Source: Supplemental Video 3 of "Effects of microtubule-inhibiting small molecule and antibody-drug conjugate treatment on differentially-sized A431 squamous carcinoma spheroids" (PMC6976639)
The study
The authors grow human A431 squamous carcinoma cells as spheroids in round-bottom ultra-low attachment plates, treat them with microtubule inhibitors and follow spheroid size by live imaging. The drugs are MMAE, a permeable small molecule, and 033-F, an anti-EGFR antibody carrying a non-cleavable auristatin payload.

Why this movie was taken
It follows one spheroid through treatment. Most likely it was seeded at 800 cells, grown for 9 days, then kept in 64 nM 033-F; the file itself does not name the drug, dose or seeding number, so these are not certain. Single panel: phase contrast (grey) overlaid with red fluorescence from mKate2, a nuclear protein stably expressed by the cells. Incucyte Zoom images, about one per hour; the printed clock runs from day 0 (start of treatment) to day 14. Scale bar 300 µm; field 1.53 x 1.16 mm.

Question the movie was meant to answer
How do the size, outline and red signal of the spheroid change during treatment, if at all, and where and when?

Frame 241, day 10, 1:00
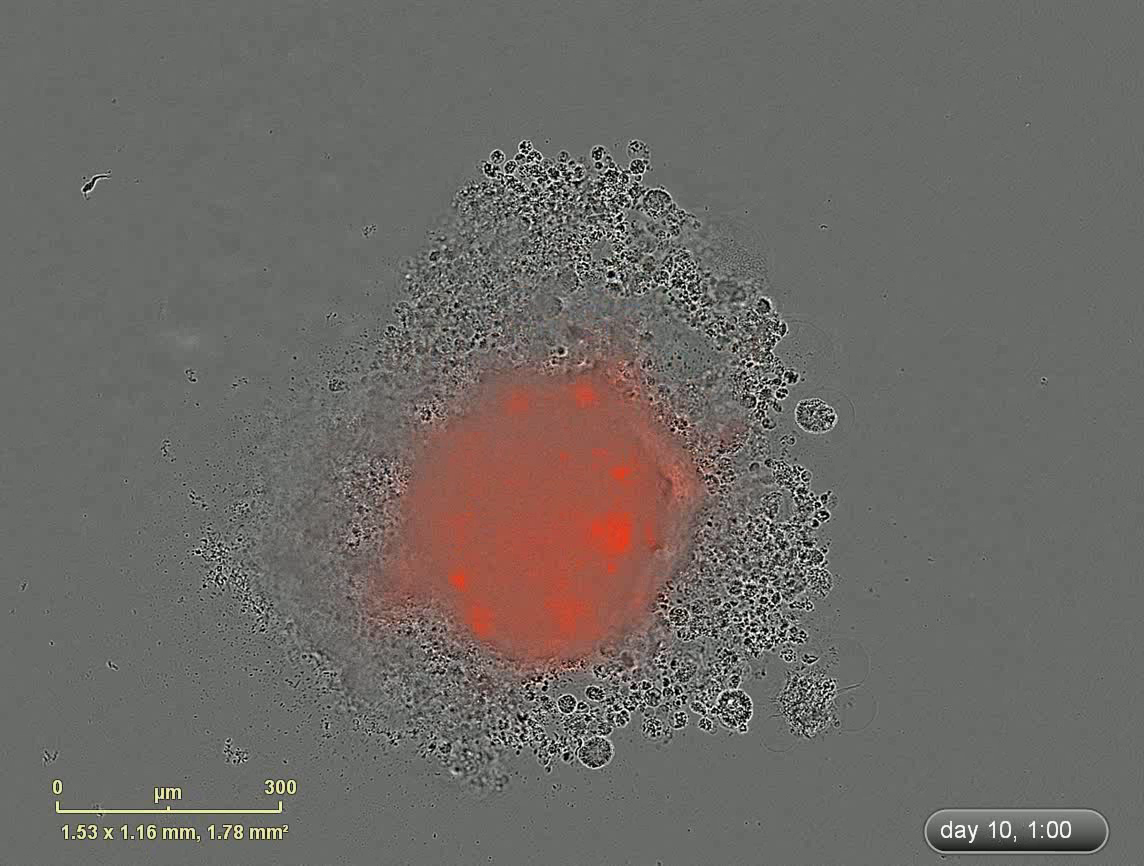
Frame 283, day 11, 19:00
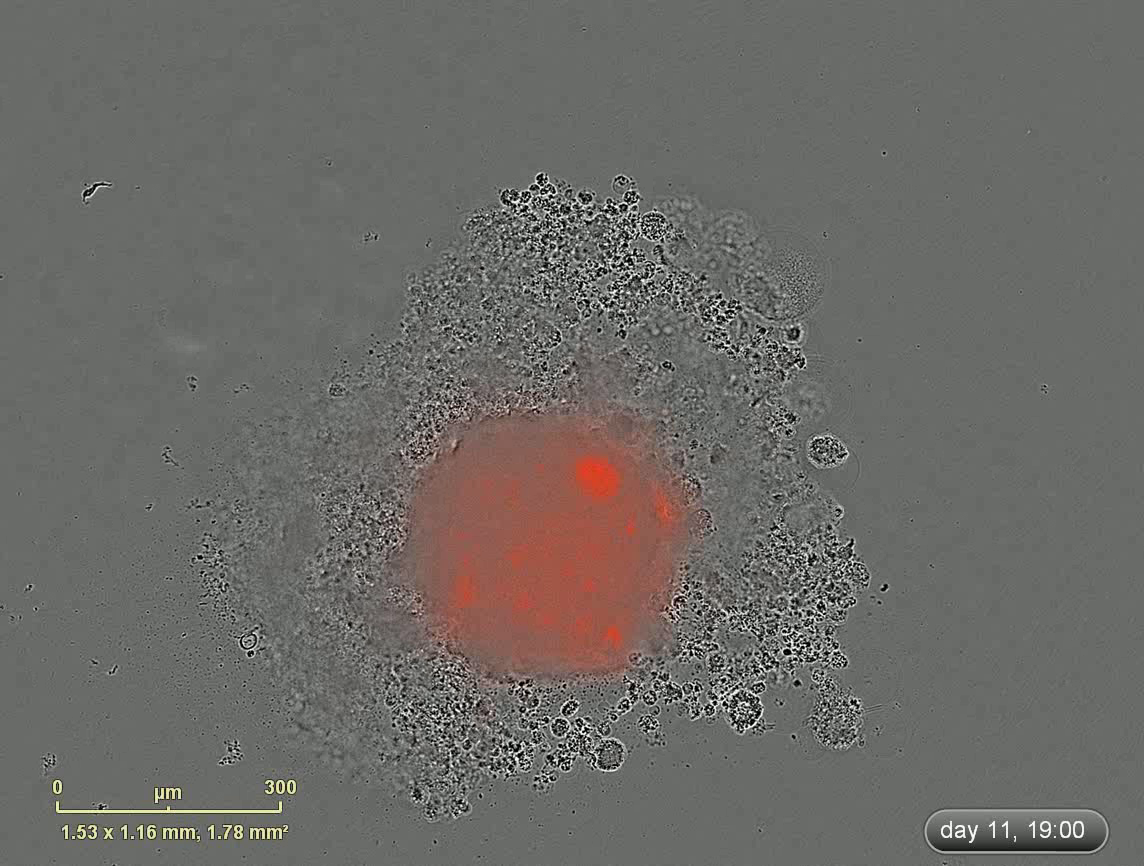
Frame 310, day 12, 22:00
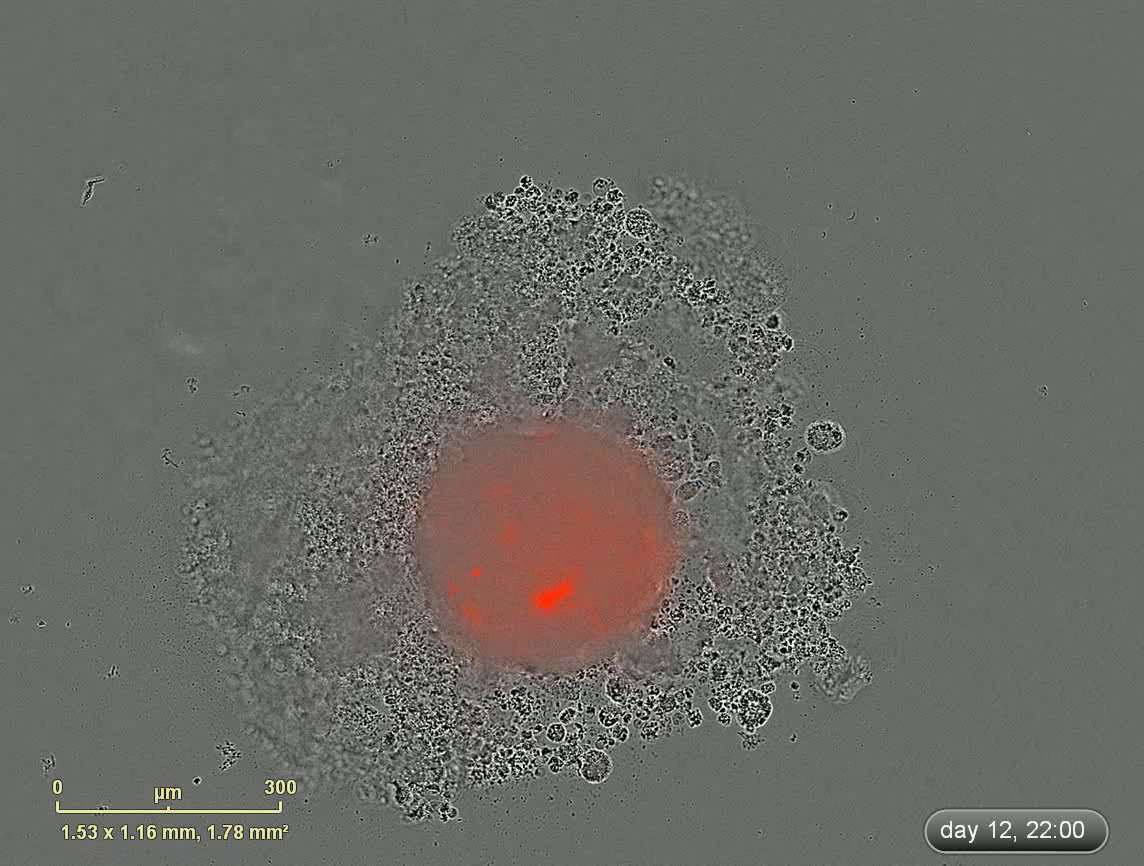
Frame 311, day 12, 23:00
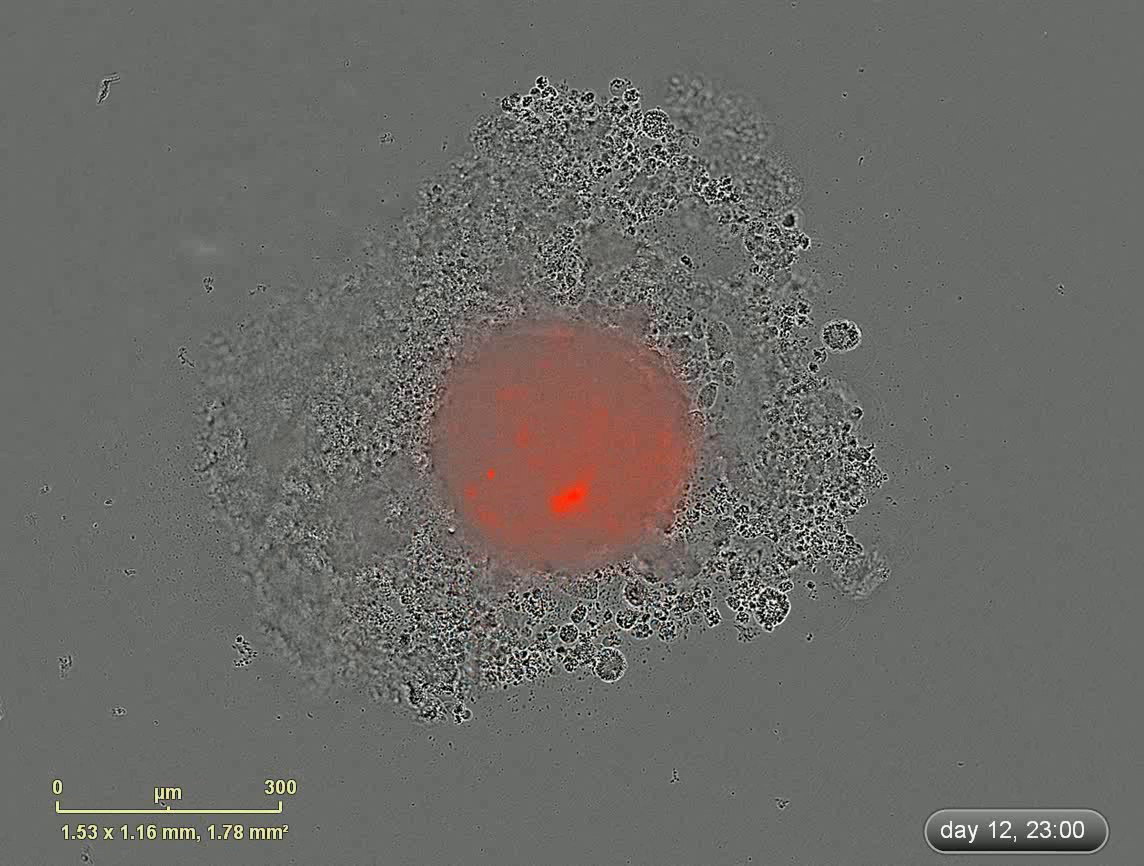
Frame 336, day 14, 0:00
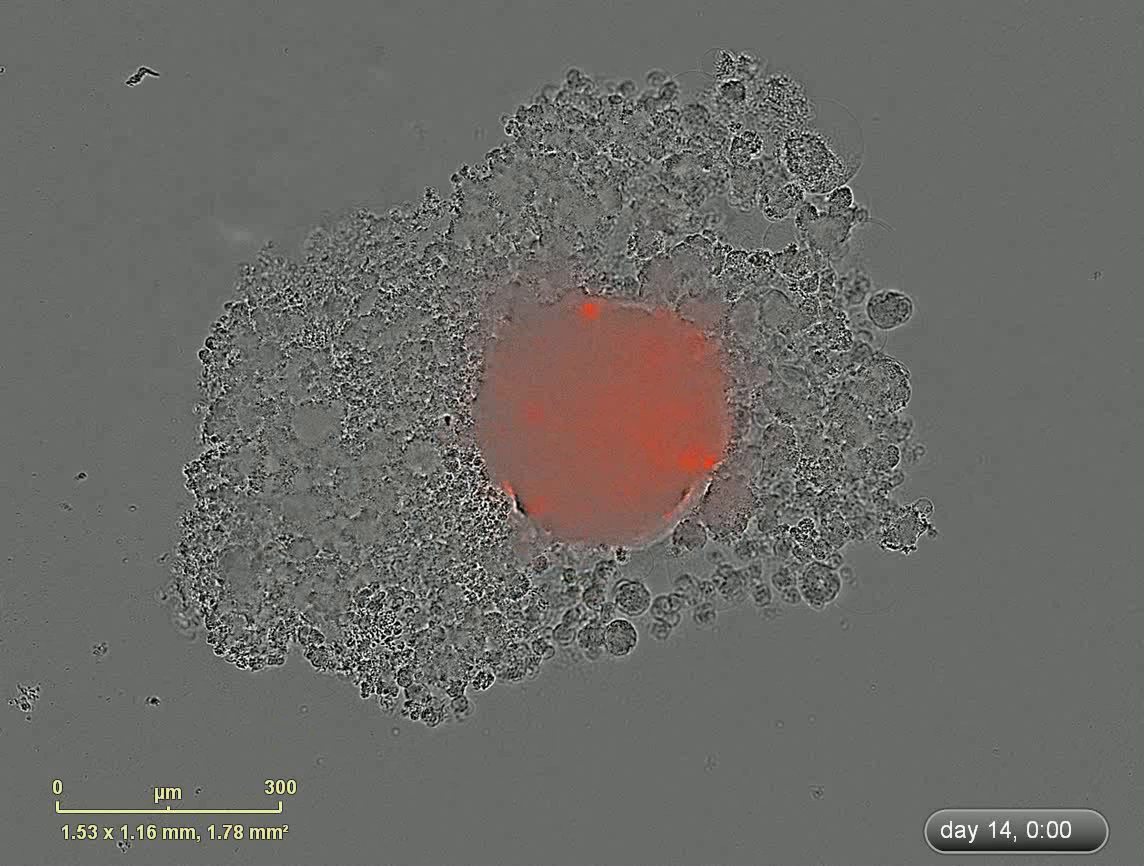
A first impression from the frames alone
Core stops shrinking at about 335 µm while the dead-looking shell keeps moving. Frames: after about a week at roughly 20 µm of diameter per day, the body stays near 340 by 330 µm from late day 12 to day 14, still compact and reporter-positive. Inference: a slow rundown would taper, so this fairly abrupt stop suggests a boundary, either a quiescent or drug-spared core or an inert remnant that cannot erode. Drug exhaustion is a third option. The outcome matters because a quiescent core could regrow.

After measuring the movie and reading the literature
Treated tumour ball's red core shrinks more slowly
In one drug-treated tumour ball the red area loses about 20-30 µm of diameter per day and then, after about day 12.5, only about 0-8; a clear stop is not shown, and the movie cannot tell whether what remains is alive.

This report concerns one spheroid. No other movie in the paper shows a high-dose case, so replication is untested. An outline from phase texture, independent of the red label, does not show the slowdown: -9.7 µm/day before frame 311 and -8.3 after, and -19.8 in the last 12 h. It is noisy, but it means the finding rests on red signal alone.

The red body does shrink more slowly late on. All five red measures agree: half-maximum goes from -20.7 to -6.0 µm/day between frames 286-311 and 311-336, and four fixed thresholds move the same way. None of 92 earlier 24 h windows is as flat as the last, for any measure. The 100 px field jump at frame 311 does not alter diameter or sharpness. The same method sees steady shrinkage without slowing in the spheroid that looks like 1 nM.

A stop is not established. Over frames 311-336 four of five red measures still shrink; the tightest threshold is flat. In the last 12 h three of five still shrink, while half-maximum and the loosest threshold do not. A smooth curve fits as well as or better than a break or hard stop in four of five, two of them by little; the tightest threshold prefers a hard stop. The core also paused for about 12 h on day 11 and resumed. Dimming of the core ends near day 12.5, which makes fixed thresholds look more abrupt.

I favour deceleration of a compact remnant (about 60%). The cause is untested: no division, death, payload or regrowth readout exists, and a stable red protein can outlast its cell. Quiescent, poorly penetrated and inert remnants all fit.

The source paper holds most of this. The spheroid is evidently the 64 nM row of Fig. 3A, Fig. 3B plots the mean 64 nM curve flattening from about 290 h, and the discussion names resistant cores that may be quiescent or necrotic. The plateau in time is plotted, not discussed. Larger spheroids are still shrinking at day 14 in Fig. 5B, so no common stopping size appears. Elsewhere, A549 spheroids shrink, plateau and regrow (PMC13356641), and quiescent spheroids resist vinblastine (PMC2361565). What is left as new is one spheroid's hourly rate change, which is of low interest. Replicates imaged past day 14 with washout would decide it.

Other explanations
1. True stop at a sharp quiescent or drug-spared boundary (about 15%). For: threshold 40 is flat and favours a hard stop (79.4 v 89.0); half-maximum and threshold 10 are flat in the last 12 h. Against: 4 of 5 measures shrink over frames 311-336 and 4 of 5 fit a smooth curve as well or better; only about a day observed.
2. Transient pause (about 10%). For: a 12 h pause on day 11 resumed. Against: 0 of 92 earlier 24 h windows are as flat.
3. Red-signal effect: dimming ends at about day 12.5, making fixed thresholds look as if shrinkage breaks there (about 10% as the whole explanation). For: intensity course; phase outline shows no slowdown. Against: half-maximum, which scales with brightness, also slows. Focus and the frame-311 jump are not the cause.
4. Drug exhaustion (about 5%). For: the methods describe no re-dosing. Against, weakly: mean curves at 4-16 nM still decline at day 14. Untested.

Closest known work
Nearest: PMC6976639 (source, opened): same spheroid; plots levelling at 64 nM and proposes a resistant quiescent or necrotic core. Left as new: only the hourly rate change in this one spheroid.
PMC13356641 (opened, passages): A549 spheroids under repeated cisplatin-pemetrexed shrink for about 10 days, then plateau; regrowth on withdrawal was tested. Same course; different cells and drugs.
PMC2361565 (opened, passages): quiescent DLD-1 spheroids are mostly insensitive to vinblastine and keep the ability to proliferate. Same resistance idea; quiescence came from serum withdrawal.
PMC3280152 (abstract only): quiescent spheroids resist gemcitabine.

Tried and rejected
A multi-movie script returned no output and was rerun. My first draft used the phase outline as weak support; retested over matched windows it does not show the slowdown, so it now counts against. Exponential taper fits worse. Hard stop is rejected for 4 of 5 red measures but favoured for threshold 40. Field jump at frame 311 rejected as cause. A common stopping size is not supported by Fig. 5B.

